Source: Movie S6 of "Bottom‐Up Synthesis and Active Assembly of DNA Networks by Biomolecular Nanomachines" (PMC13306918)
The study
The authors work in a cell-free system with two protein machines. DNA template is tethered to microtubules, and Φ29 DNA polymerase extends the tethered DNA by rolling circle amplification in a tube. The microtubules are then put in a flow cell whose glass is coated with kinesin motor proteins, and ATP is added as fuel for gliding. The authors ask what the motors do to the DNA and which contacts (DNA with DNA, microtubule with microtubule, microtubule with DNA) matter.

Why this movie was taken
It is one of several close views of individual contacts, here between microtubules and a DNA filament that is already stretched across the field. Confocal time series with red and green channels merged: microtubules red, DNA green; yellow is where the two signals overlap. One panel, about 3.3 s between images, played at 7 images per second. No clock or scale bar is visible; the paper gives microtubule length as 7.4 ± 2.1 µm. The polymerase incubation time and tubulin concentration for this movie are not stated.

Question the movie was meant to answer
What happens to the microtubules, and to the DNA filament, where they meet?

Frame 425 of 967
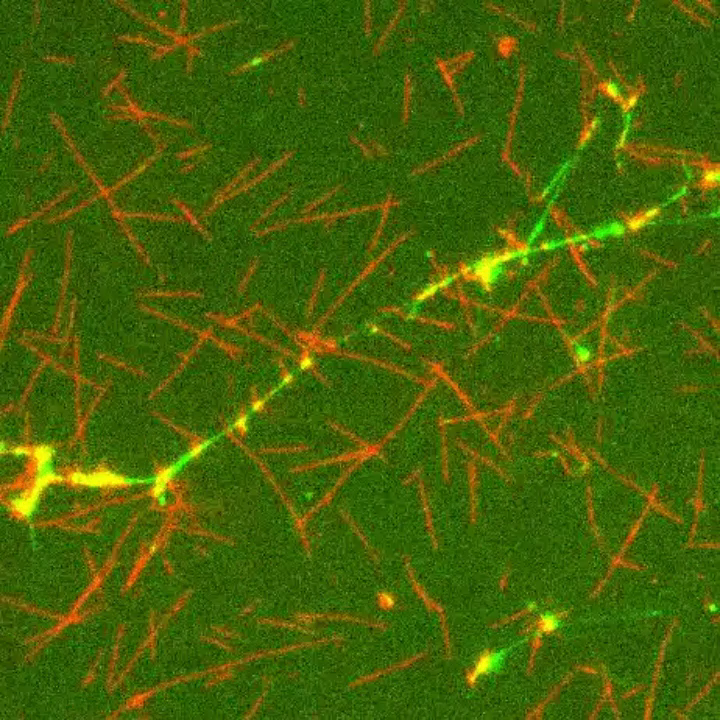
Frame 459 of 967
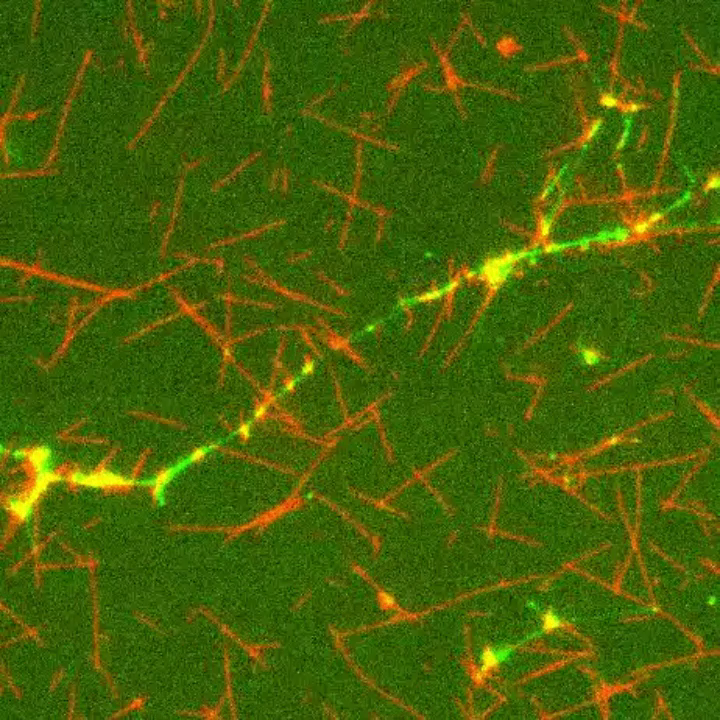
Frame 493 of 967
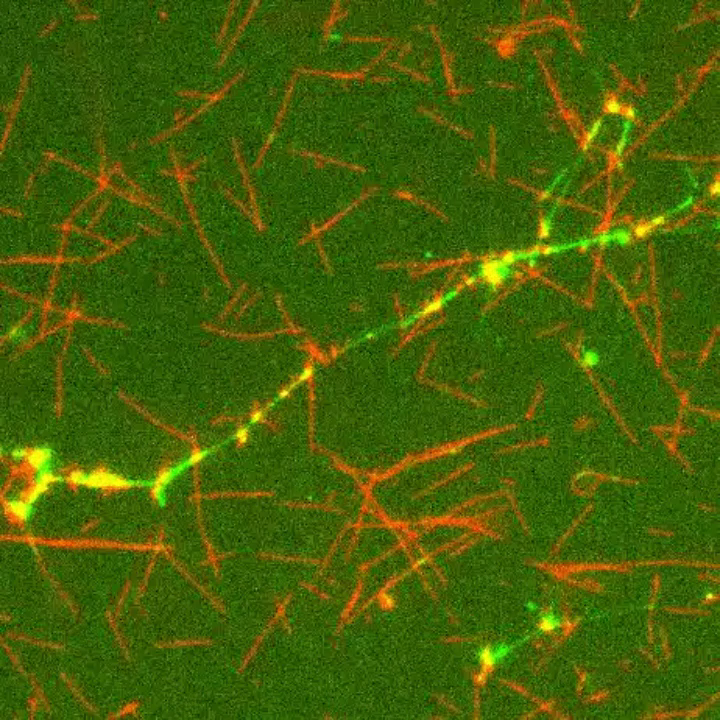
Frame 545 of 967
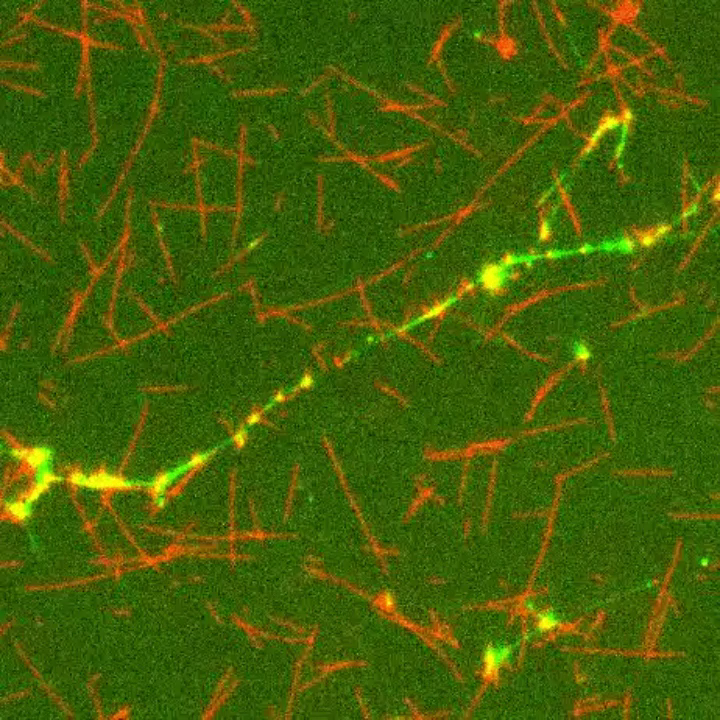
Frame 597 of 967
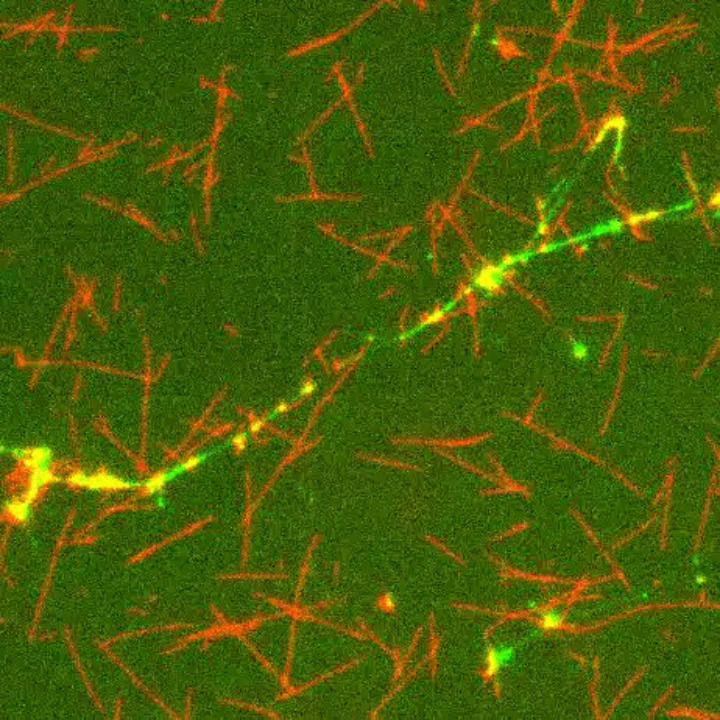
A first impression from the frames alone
The filament drops onto a neighbouring cluster and fuses with it permanently. Until about frame 407 the bright cluster sits beside and below the filament, which passes above it. In the frame 425 jump the filament lands on it. From then on the cluster is a node in the line: it stays joined through later slips, and by frames 901–965 it looks elongated along the filament rather than round. The notes treat this as straightening only. It also looks like coalescence, a DNA–DNA contact that lasts while nearly all microtubule contacts are temporary. Inference: relaxing tension brings separate DNA bodies together and the network coarsens by sticking.

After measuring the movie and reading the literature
A slipping DNA strand sticks to a clump
In one recorded event, a taut DNA strand slips off its holding points, swings onto a neighbouring DNA clump and stays with it for the remaining seven minutes, although the two were probably already loosely linked.

In this movie a taut DNA line passes above a bright DNA-microtubule cluster and later runs through it. This is one event in one movie. Height, force and DNA mixing could not be tested, because there is no z-stack, force probe or second DNA label.

Before the jump the line lies about 2 µm from the cluster centre with a darker band between them. The approach has two steps. The line loses a branch point at frames 373-377 and the gap narrows to about 1.2-1.4 µm. Then, within one imaging interval at 423-425, the left arm leaves its bend and sweeps onto the cluster. Static spots do not jump, so this is neither drift nor a splice.

The two then stay joined in 127 of 127 images, about 7 min. Filament height beside the cluster follows the cluster (r=0.62-0.87; off-line cluster -0.03 to 0.37), but a far right bead does not (r=0.12).

Two results count against a first meeting of separate bodies. A faint strand already links the cluster to a branch of the filament. And their motions were already related before landing: the left bead with r=0.62 and 0.37 at two lags, and the filament height with r=-0.63 to -0.75, opposite in sign to afterwards. I infer lasting adhesion (about 70%), probably tightening an existing loose link; fusion itself is unproven.

The cluster's aspect ratio rises from about 1.1 to 1.53. Laying a line over the earlier cluster gives at most 1.21 at the same threshold, and 2 of 2 off-line clusters show no such rise. But high thresholds alone give up to 1.56 from overlay, and the filament brightens beside the cluster, so a dense segment moving in remains possible.

Repeats are mixed: 1 of 2 movies measured. In S8 satellite clusters merge and stay merged. In S5 two aggregates gain only a thin bridge that fails at several later samples. Chains in S5 also break, so coarsening by sticking is not shown. Microtubule signal surrounds the contact, so a DNA-DNA bond is inferred.

The source paper already reports fibre attraction, aggregation and thickening (Movie S8) and builds adhesion on crossing into its model. None of its six figures shows this S6 event. Axon zippering is the nearest outside parallel opened. The finding is real but ordinary for this system; only the elongated cluster is a fresh, uncertain detail.

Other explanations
(1) Overlap at another height without a bond: about 12%. For: single focal plane; the downward tail stays. Against: 127 of 127 images, co-motion changing sign after landing. (2) One already linked network tightening, the thin side strand shortening as the line slips: about 55% as a contributing cause, compatible with adhesion. For: strand, gradual gap closure, related motion before landing. Against: the main line was apart and its contact is new. (3) Microtubules bridge or push them together: about 15%. For: red signal between and around them. Against: no single microtubule seen carrying them. (4) Elongation is only superposition, saturation or a dense filament segment moving in: about 35% for the late values. For: overlay at high thresholds 1.25-1.56 and left-side brightening 187 to 243. Against: overlay maximum 1.21 at threshold 215 and no such rise in 2 off-line clusters. (5) Drift or splice: rejected; static spots do not jump at 425.

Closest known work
PMC13306918 (source, opened): same system and mechanism class (DNA fibre attraction, aggregation and merging, Movie S8); it does not describe the S6 landing or the later elongation. PMC5478281 (opened, passages around search words): axon shafts adhere and zip, adhesion competing with tension, coarsening the network and unzippering under pull; same logic, different material, no landing on a cluster. Searches gave nothing closer (titles and openings only). Left as new: only the detail that one captured cluster became elongated along the line.

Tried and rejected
Connected-component aspect ratio jumped to 2.7 at landing only because the filament joined the mask; replaced by a windowed core with overlay control. Lengthwise profile correlation was weak (0.29 right, 0.50 left) and spoiled by ridge losses; replaced by bead tracking. My earlier claim that S5 repeats the merger failed when measured and is withdrawn. My earlier use of co-motion as proof of a new bond is narrowed, because a pre-landing test found related motion already. Early red-blob tracks wandered and were used only after frames 240 and 350. The first script ran out of memory.

